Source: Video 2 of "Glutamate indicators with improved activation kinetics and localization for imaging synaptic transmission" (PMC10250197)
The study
The authors make new variants of iGluSnFR, a fluorescent protein sensor displayed on the cell surface that reports glutamate outside the cell, and test them in purified protein, cultured neurons and the cortex of living mice.

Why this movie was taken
It is an in vivo test of one variant, iGluSnFR3.v857, anchored to the membrane by a PDGFR transmembrane domain and delivered by AAV. Excitatory neurons in mouse visual cortex are filmed by two-photon microscopy with no visual stimulus. The text refers to the movie as a recording of spines and boutons. Single greyscale panel, one channel: brighter means more fluorescence from the sensor, which rises when it binds glutamate. Excitation 1010 nm, emission 525/50, ×20 1.0 NA objective. Acquired at 156 Hz; field 122 × 61 µm (about 0.24 µm per pixel). No clock or scale bar is printed. The file has about 500 distinct frames out of 1000; playback speed, any averaging, and whether this mouse was awake are not stated.

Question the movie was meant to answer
Without a visual stimulus, does the sensor's fluorescence change in these neurons, and if so where, how strongly and for how long?

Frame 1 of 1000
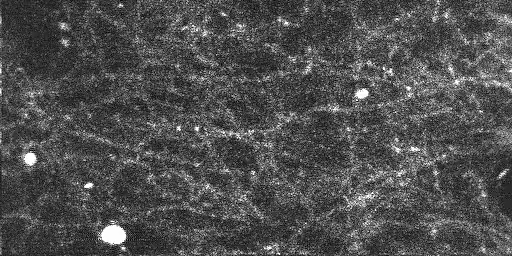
The excitatory neurons here carry iGluSnFR3 on their outer membrane, so they act as detectors of the glutamate that synapses release around them. When an action potential reaches a bouton, calcium entry makes vesicles fuse; glutamate crosses the cleft to receptors on a neighbouring spine, then diffuses away and is taken up, largely by astrocyte transporters. From other work, the cleft clears within milliseconds, while sensor signals last longer because they also depend on spread and unbinding. The PDGFR anchor displays the sensor over both axons and dendrites, so a flash would locate glutamate near a labelled membrane without saying whether that membrane released or received it. With no visual stimulus, the experiment asks whether ongoing cortical activity alone produces such flashes.

At this moment the neuropil shows a dim, dense mesh of sensor-bearing processes, with a few thin neurites traceable across it and small brighter puncta, probably boutons or spines. The darker rounded gaps are probably unlabelled cell bodies or vessels. A few saturated bodies, the largest about 6 µm across, are too big for single synapses and may be sensor aggregates or autofluorescent material. One frame cannot separate resting sensor brightness from glutamate release; that needs a change over time.

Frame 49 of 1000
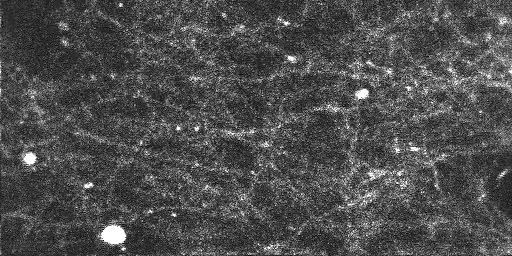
Several synapses in the neuropil have just released glutamate. Two compact spots about 1 µm across, the size of a bouton or spine head, stand out where there was only faint mesh one image earlier. One is in the upper middle. The other, about 15 µm right of and above the largest saturated body, is stronger and reaches about two and a half times its resting signal. A third brightens near the oblique neurite, about 10 µm below and left of the right-hand cluster. Neighbouring landmarks hold their places, so tissue movement is an unlikely cause, and the surrounding mesh does not brighten with them, which fits transmitter confined to single sites. Their decay is not yet visible, but a strong flash at label 45, about 14 µm right of the right-hand cluster, has already faded by 47.

Such flashes have appeared since the start at roughly one or two new sites per image, so release is ongoing and dispersed. Other puncta, including the close pair left of centre and the right-hand cluster, stay bright throughout and more likely reflect dense sensor. The large saturated bodies also stay unchanged, consistent with aggregates or autofluorescence, although saturation could hide changes.

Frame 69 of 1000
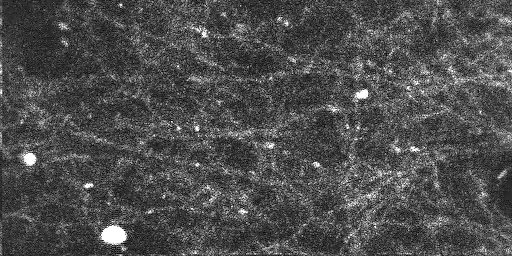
The synapses that flashed at label 49 have cleared their signals, and separate sites have since lit up, so spontaneous release is scattered and brief. The upper-middle spot keeps most of its brightness at 51 and is at mesh level by 53; the stronger spot above the largest saturated body follows the same course, confirming a second release. If each distinct image were one 156 Hz scan shown twice, each signal would last about 10 ms, but averaging is unknown.

Now about five compact puncta are bright together across the neuropil, roughly twice the usual number so far. The strongest, just below the larger dark gap right of the central one, is absent just before and rises to about two and a half times rest. Others appear right of and below the central gap, while the upper-left one was already bright at 65 and 67, so they are not strictly simultaneous. This near-coincidence could be a small burst of local firing, but chance overlap of independent releases would also produce it at this rate. The mesh between them does not brighten, which argues against widespread glutamate spillover.

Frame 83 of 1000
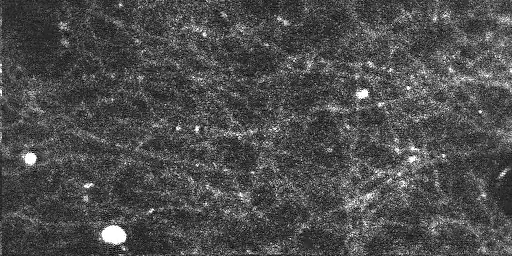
The synapses that lit up nearly together have cleared their glutamate signal, and release has moved to other sites. The spot below the larger gap is at half strength by label 71 and in the mesh by 73, and the one below the central gap is lost as fast. This repeats the course of the first flashes, probably as glutamate diffuses away and unbinds from the sensor. The site right of the central gap lights again at 75, an early sign that one synapse, or close neighbours, can release repeatedly within a short time.

A new site then lights up beside the right-hand cluster, absent at 79, visible at 81 and stronger at 83, when it more than doubles its resting signal. Its persistent neighbour, only about 2 µm away, keeps its usual brightness, so the sensor resolves this synapse without obvious spillover. The continued rise could mean a second release or a first one caught before its peak.

A second clear spot appears at 83 on the lower right side of the larger gap, and a weak one flickers below the steady lower-left punctum, nearer to noise.

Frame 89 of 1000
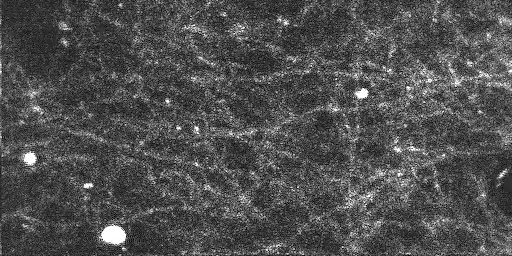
The synapse beside the right-hand cluster loses its glutamate signal within about two images: it falls to roughly half by the image after label 83 and is at mesh level by 87. Its steady neighbour barely changes, so a focus shift is unlikely to explain the loss. The drop fits a brief, local release, with transmitter diffusing away and the sensor unbinding. It gives no support for sustained refiring, though it cannot tell one release from two in quick succession.

Different sites then release. A compact punctum about 7 µm above the close pair left of centre is absent at label 87 and at more than twice its resting signal by 89, and another appears at 89 near the left edge of the lower neuropil.

The mesh as a whole is also about 2 % brighter in this one image, and several long neurites look clearer. Pooled small releases, a slight depth change or laser noise could each explain so small and brief a change, so I would not read it as glutamate spreading along neurites.

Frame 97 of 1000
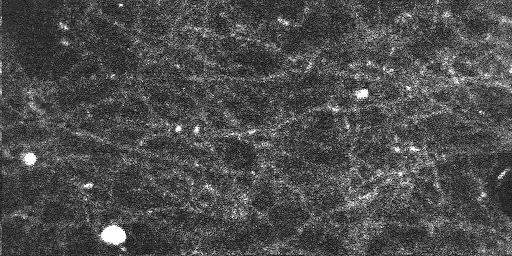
The synapse that had just lit above the close pair has cleared its glutamate: its punctum is still bright at label 91, faint at 93 and gone by 95, another short-lived signal. Other sites take over for single images: one at 91 right of and above the lower-left punctum, continued brightness near the left edge of the lower neuropil, and two at 93 in the lower right. All have faded by the next image or two, which fits release at new sites with similarly quick loss of sensor signal.

From 95 to 99 the left member of the close pair is larger and about a quarter brighter, while its partner about 4 µm away rises by only about a tenth. Glutamate has probably been released there, adding to an already high resting signal; near saturation the true rise may be larger. This revises my earlier reading of that punctum as simply dense sensor: a steadily bright site can also be an active synapse.

The mesh shows no general rise, so activity still looks sparse and local.

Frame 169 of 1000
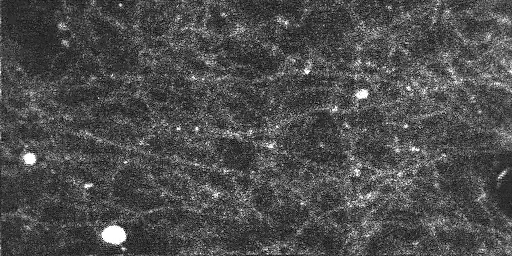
Cortical release falls silent for a few images and then resumes at several sites at once. Until about label 150 synapses flash at one to two new sites per image. At 109 a site about 10 µm below and left of the right-hand cluster lights for the second time, with weaker spots within 4 µm of it. At 115 four separate sites flash, including the one above the largest saturated body that flashed at 49. At 143 the site above the close pair releases again, and at 145 one lights on a neurite near the central gap. Each is gone within a few images.

From 153 to 161 no clear flash appears anywhere, and the mesh dims by about 6 % while the steady puncta hardly change. Loss of focus or laser power should dim those too, so the local network probably stopped releasing glutamate together, a pause of about 35 ms if images are unaveraged scans. Release returns at 163 to 165, and by 169 about six sites are active, among them the one right of the central gap and others in the upper middle and below the larger gap. Such a shared stop and restart supports common network drive better than the coincidence alone.

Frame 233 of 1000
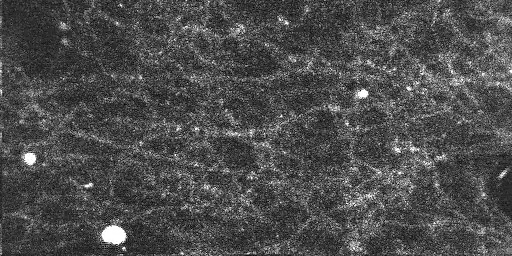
Synapses continue to release glutamate briefly at scattered sites, with no return to silence. The group at label 169 gives way to other sites within two or three images, so the restart becomes ongoing activity at about two new sites per image. No signal spreads across the mesh.

The strongest flash lies about 14 µm right of the right-hand cluster: it reaches about 2.4 times rest at 175, fades within a few images and lights again at 223. A flash occurred in the same place at 45, good evidence for intermittent release at one synapse or at close neighbours. At 201 a spot appears beside the right member of the close pair, gone by 212. At 213 a weak punctum appears right of the central gap, where flashes occurred at 69 and 169; it may be the same synapse releasing again, as expected if boutons release only on some spikes.

At 233 several sites are still active, one in the lower right and weaker ones in the left half and right of the cluster. The close pair looks dimmer, probably noise or slow bleaching of dense sensor.

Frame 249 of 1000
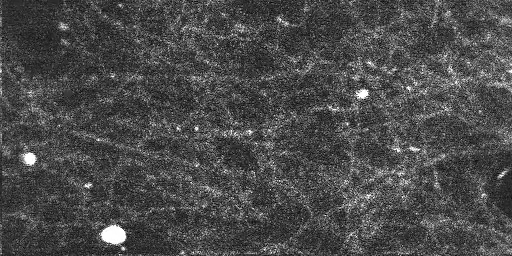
Synapses fire another small group of releases, and then release stops across the whole field. At label 237 compact puncta appear right of and below the central gap and about 2 µm below the right member of the right-hand cluster. The latter is the site that flashed at 83, so this synapse, or a tight neighbour, releases again; it stays bright at 239 while the cluster's own puncta remain unchanged. Both have sunk into the mesh by 241, again fitting local release, clearance and sensor unbinding.

From 243 to 249 no clear flash appears anywhere, where one to two new sites per image had been usual, and the mesh begins to dim. This is the second such silence, and it too spans the field, so spiking has probably dropped in many axons together rather than at one synapse. The dimming mesh suggests that ongoing releases too small to resolve singly had been adding to its brightness. The steady puncta keep their places and much of their brightness, so loss of focus is an unlikely explanation.

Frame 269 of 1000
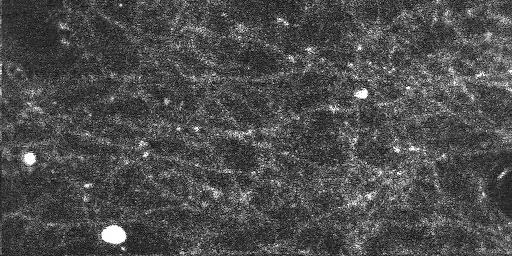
The silence lasts until about label 265, and then synapses release glutamate at many places almost together, the widest burst so far. From 243 to 265 only two clear flashes appear, one in the lower right at 261 and one at 265, against one to two per image before. The mesh sinks to about 7 % below its usual level while the steady puncta barely change. If images are unaveraged scans, the pause lasts about 75 ms.

A few sites return at 267. At 269 about thirteen light at once, against a usual two: two about 2.6 µm apart left of the close pair, the site above that pair for at least the third time, others in the upper middle and right, and some in the lower left. The mesh recovers in the same few images. Such wide scatter favours shared drive to several axons over one axon's boutons. Silence ending in a synchronous restart resembles the switch from a silent down state to an active up state, known in mouse cortex under anaesthesia and in quiet wakefulness (PMC5444901), though this pause is short and no electrical recording confirms it.

The burst's decay is not yet visible.

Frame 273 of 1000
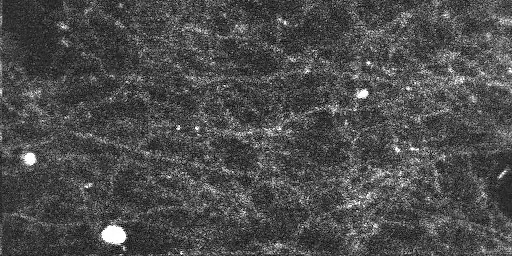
The synapses in the scattered burst clear their glutamate quickly, and release passes to a few single sites. By label 271 the site above the close pair and one of the two puncta left of it are gone, and the other is at about half strength, lost in the next two images. Such a rapid, nearly shared fall fits one short volley reaching several axons, with diffusion, uptake and sensor unbinding then ending each signal.

Three or four different sites light at 271, including one in the upper middle and two in the lower right. The lower right one that is still bright at 273 lies below the right-hand cluster; the others have faded. At 273 a compact spot appears on the neurite right of the close pair, its decay not yet visible. So the network has not fallen silent again after the burst but has returned to ongoing, scattered release.

The mesh stays at its recovered brightness, and the close pair and right-hand cluster keep theirs, so focus is an unlikely cause of the losses.

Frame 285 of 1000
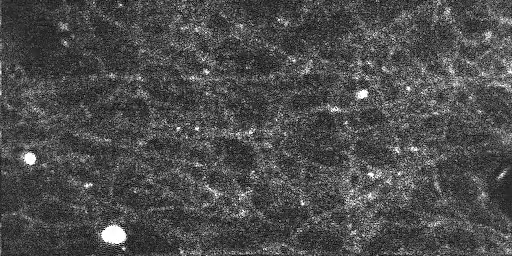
Synapses release glutamate steadily after the burst, with a second group at label 281, when about eight sites are bright across the field. One is right of the central gap, visible at 279, stronger at 281 and lost by 283; flashes in the same place at 69 and 169 make repeated release by one synapse, or by tight neighbours, more likely than chance. The left member of the close pair is at rest at 279, about a third brighter at 281 and near rest at 283, while its partner does not rise. This resembles its event near 97 and supports repeated release at or beside this bouton or spine, without spillover to its partner.

Other sites flash at 279 to 283 in the left half and at the edges of the field, each for one to three images. Eight sites together is less than at 269 and could still include chance overlap.

At 285 strong puncta appear in the upper middle and about 10 µm below and left of the right-hand cluster. The latter is where flashes occurred near 49 and at 109, a third event. Their decay is unseen.

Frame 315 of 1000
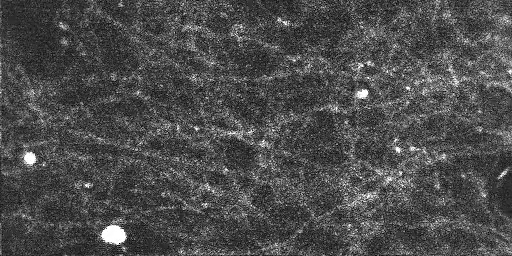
Synapses release glutamate at scattered sites and then as a local group, with most signals gone within two images. The upper-middle and below-cluster puncta seen at label 285 have vanished by 290, confirming that both were brief. At 301 a compact spot lights strongly between the larger gap and the right-hand cluster, absent at 299, at a third of its peak by 303 and lost by 305; weaker flashes appear in the same image in the upper left and upper right.

At 305 three puncta within about 5 µm appear above and left of the close pair, one of them the site that flashed at 89, 143 and 269. Others appear right of and below the central gap and on the right, all gone by 311. The left member of the pair also swells at 305 while its partner stays steady, a third event there. Such tight grouping could be neighbouring boutons on one axon, or inputs sharing drive.

By 315 spots brighten above the upper saturated body, in the upper right and on the lower right side, their decay unseen. No silence interrupts this stretch.

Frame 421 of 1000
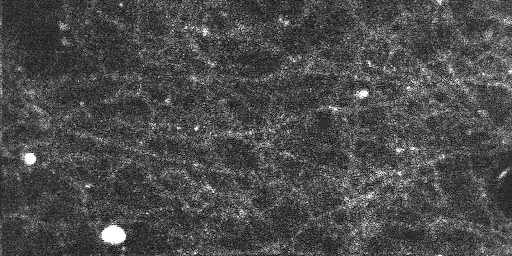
Synapses continue to release glutamate briefly, mostly at sites active before, with a shallow pause and a restart. At label 333 the site below and left of the right-hand cluster lights strongly again, as near 49 and at 109 and 285. At 349 a punctum lights about 2 µm below the cluster's right member, the site of the 83 and 237 events, and has faded by 353. Its neighbours remain, supporting local release with little spillover.

An upper-left punctum lights at 349, is absent from 355 to 419 and reappears in the same place at 421; it also flashed at 67. This is good evidence for intermittent release at one synapse, or at neighbours too close to resolve.

From about 375 to 389 almost no flash appears and the mesh dims slightly, a weaker version of the silences at 153 and 243. Release then resumes, with about seven sites at 403 and seven at 405, among them the site above the largest saturated body at about 2.5 times rest. Again the pause and the return are shared across the field, pointing to network drive rather than to single synapses.

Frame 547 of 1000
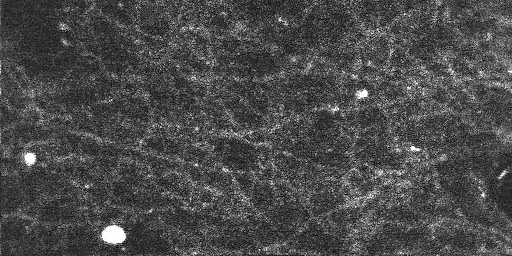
The cortex alternates between release and silence: synapses stop flashing across the field at about label 433 to 447 and again at 503 to 523. In the longer pause only one flash appears in eleven images, about 70 ms if these are unaveraged scans. The mesh dims by 5 to 6 % while the steady puncta keep their brightness, so neither focus nor laser power explains it. Each silence ends abruptly, with about six to eight sites lit at 451 and seven at 525. This repeats the stop and restart before the 269 burst and strengthens the idea of brief down-state-like pauses, although only electrical recording could show that the neurons were hyperpolarised.

Between pauses release is scattered and short, with six sites at 485, one just above and right of the largest saturated body. The site about 2 µm below the cluster's right member lights at 525, fades by 529 and lights again at 533, so it can release twice within a few images. The right member itself is modestly brighter from about 525 to the end of this stretch, a slow change better explained by dense resting sensor than by release. Flashes become rare again from 537.

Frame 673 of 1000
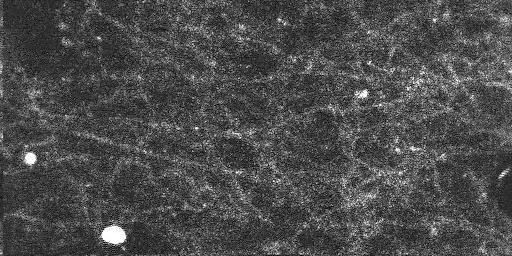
Synapses resume scattered, brief release at about one and a half new sites per image, with no further long silence. The strongest events come at label 569: a spot at the upper left rim of the central gap reaches nearly three times its resting signal and is down to a fifth of its peak rise in the next image, and another in the left half fades over two to three images. A third lights above and right of the right-hand cluster, where one flashed at 403. At 589 the rim site lights again after ten images near mesh level, so this is a fresh release and not a slow decay. At 643 a site near the left edge gives the largest rise relative to noise so far.

The punctum about 2 µm below the cluster's right member lights at 609 and 611 and again at 643 and 645, so it remains one of the most repeatedly active sites.

At 673 a few sites are bright, including one in the upper left that also flashed at 591. The recurrence of the same small set of places fits boutons that release on only some spikes, or axons that fire rarely.

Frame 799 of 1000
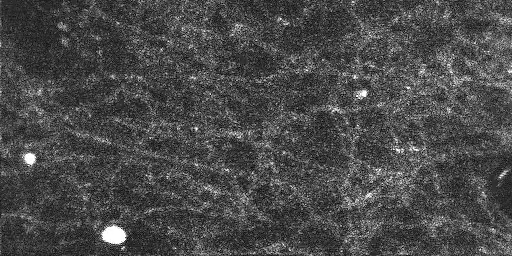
Synapses release glutamate more often than before, at about two new sites per image, without a silent period. Each flash is still confined to one site and gone within a few images. Groups of about six sites light together at labels 677, 699, 735, 743 and 787, none as wide as the burst at 269. The strongest, at 699 in the upper middle, is where one of the 269 flashes lay, and that site lights again near 779. At 737 two sharp puncta appear in the left half. The site above the close pair fires at 719 and at 759, and the one below the right-hand cluster at 703 and again at 751 to 753. So the same places keep recurring, as expected for boutons that release on only some spikes.

Groups of six are only a little more than independent release at this rate would give, so shared drive is less certain here than at the restarts after silence. The cluster's own bright members change only modestly, which supports dense resting sensor there.

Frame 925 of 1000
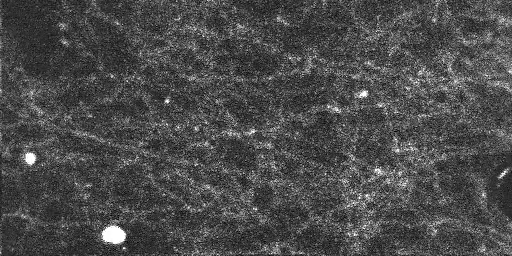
Synapses stay active at about two new sites per image, and a few now release in trains rather than singly. A punctum in the left half rises at label 839 and stays bright through 853, far longer than the one or two images of a single flash, then is absent until a weak event at 877, fires again from 883 to 889 and once more at 907. Repeated release by one bouton, or by close neighbours, best explains this. The left member of the close pair is likewise bright for most images from 823 to 829. A spot above and left of the largest saturated body fires at 829 and again at 841, with clear dimming between, so it too has released more than once.

At 877 and at 883 about eight sites light together, at 883 including strong ones right of and below the central gap and in the upper right; most have faded within two images, suggesting brief shared drive or chance overlap. The strongest single flash, at 917, lies below the larger gap where one flashed at 69.

The spot about 5 µm below and right of the upper saturated body differs: it brightens gradually and fluctuates from 883 to 907, so dense sensor shifting slightly may contribute. At 925 the site above the close pair has just lit again.

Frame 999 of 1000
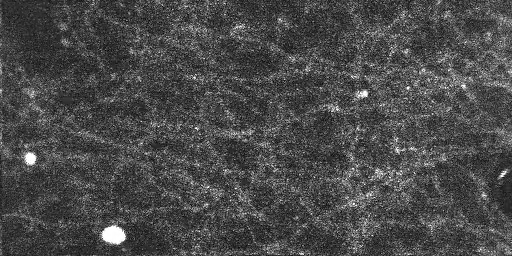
Synapses keep releasing glutamate to the end of the movie, at somewhat under two new sites per image. The left-half punctum from 925 is gone by 929. At 937 a site in the upper left, the one that flashed at 349 and 421, lights and is lost by 943. At 961 and 963 about five new sites light in each image, and the left member of the close pair brightens strongly, then falls over about five images while its partner stays steady. That is slower than most flashes, so it probably releases more than once. The spot above and left of the largest saturated body peaks at 961, 967, 971 to 973 and 987 with dimming between, which fits repeated release better than a shift in depth. At 969 the site below the right-hand cluster fires again. Three clear spots are still bright at 999, so the movie ends during ongoing activity.

Overall, without a stimulus the sensor shows brief, micrometre-sized flashes at a recurring set of sites, interrupted by a few field-wide silences and sharp restarts. The movie cannot say which side of each synapse carries the sensor, and exact times depend on whether images were averaged.

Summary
When an action potential reaches a bouton, vesicles fuse and glutamate crosses the cleft, diffuses away and is taken up. iGluSnFR3 on nearby membrane brightens as glutamate binds and dims as it unbinds. Here, cortical synapses appear to release glutamate without a visual stimulus, at about two new sites per image, roughly 900 clear flashes in all. Activity is not even. Release stops across the field at about labels 153 to 161, 243 to 265, 433 to 447 and 503 to 523, with a shallower pause near 375 to 389. The mesh dims by 5 to 7 % in the clearest pauses (153, 243, 503), and each silence ends with several sites lighting together (165 to 169, 269, 451, 525). The burst at 269, with about thirteen sites, is the widest. Later activity is denser, without long silences, and a few sites release in trains (839 to 853). Most flashes recur at the same places. Some persistent puncta, such as the left of the close pair, dim steadily while the mesh barely changes, more like bleaching of dense sensor or autofluorescent material than a depth shift. If each distinct image is one 156 Hz scan, the movie covers about 3 s.

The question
Yes: fluorescence changes without a stimulus. Flashes sit on or beside neurites and average about 1.1 µm wide at half height; nothing measurable remains 2 µm away. Clear flashes typically rise by about 80 to 130 % of the local resting signal, the largest by about 185 %. They rise within about one image; the average falls to about 40 % in the next and 12 % in the one after. That is a decay of about 7 ms if images are unaveraged, twice that if two scans were averaged. In the paper's 100 frames per second culture movie, with another anchor, flashes fall to half in 10 ms, so averaging cannot be excluded. Shuffling the images in time leaves few flashes this bright, so most are not noise, and lateral movement is negligible. The movie cannot assign flashes to spines or boutons, and no glutamate-insensitive control was filmed.

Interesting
The field-wide silences are the most unexpected feature. Only two flashes appear in twelve images from 243 to 265, the mesh dims and steady puncta barely change, which argues against focus or laser loss. They resemble the silent down states of cortex in anaesthesia and quiet wakefulness (PMC5444901), but at about 35 to 80 ms, if unaveraged, they are brief. I am confident that release pauses, less about the cause. Simultaneous field potential recording, with the animal's state noted, would test it.

Some sites release repeatedly: above the close pair (89, 143, 269, 305, 719, 925) and below the right-hand cluster (83, 237, 349, 525, 643, 969). About three quarters of flashes share their place, within 0.6 µm, with another, far above chance. Boutons may release on only some spikes, or their axons may fire rarely. Presynaptic calcium in a second colour would separate these.

Glutamate seems well confined: average flashes leave no signal beyond 2 µm, and bright neighbours 2 to 4 µm away change little (83, 281, 305). Yet the mesh dims during silences, so pooled unresolved release probably adds a faint shared signal. Blocking transporters should raise both.

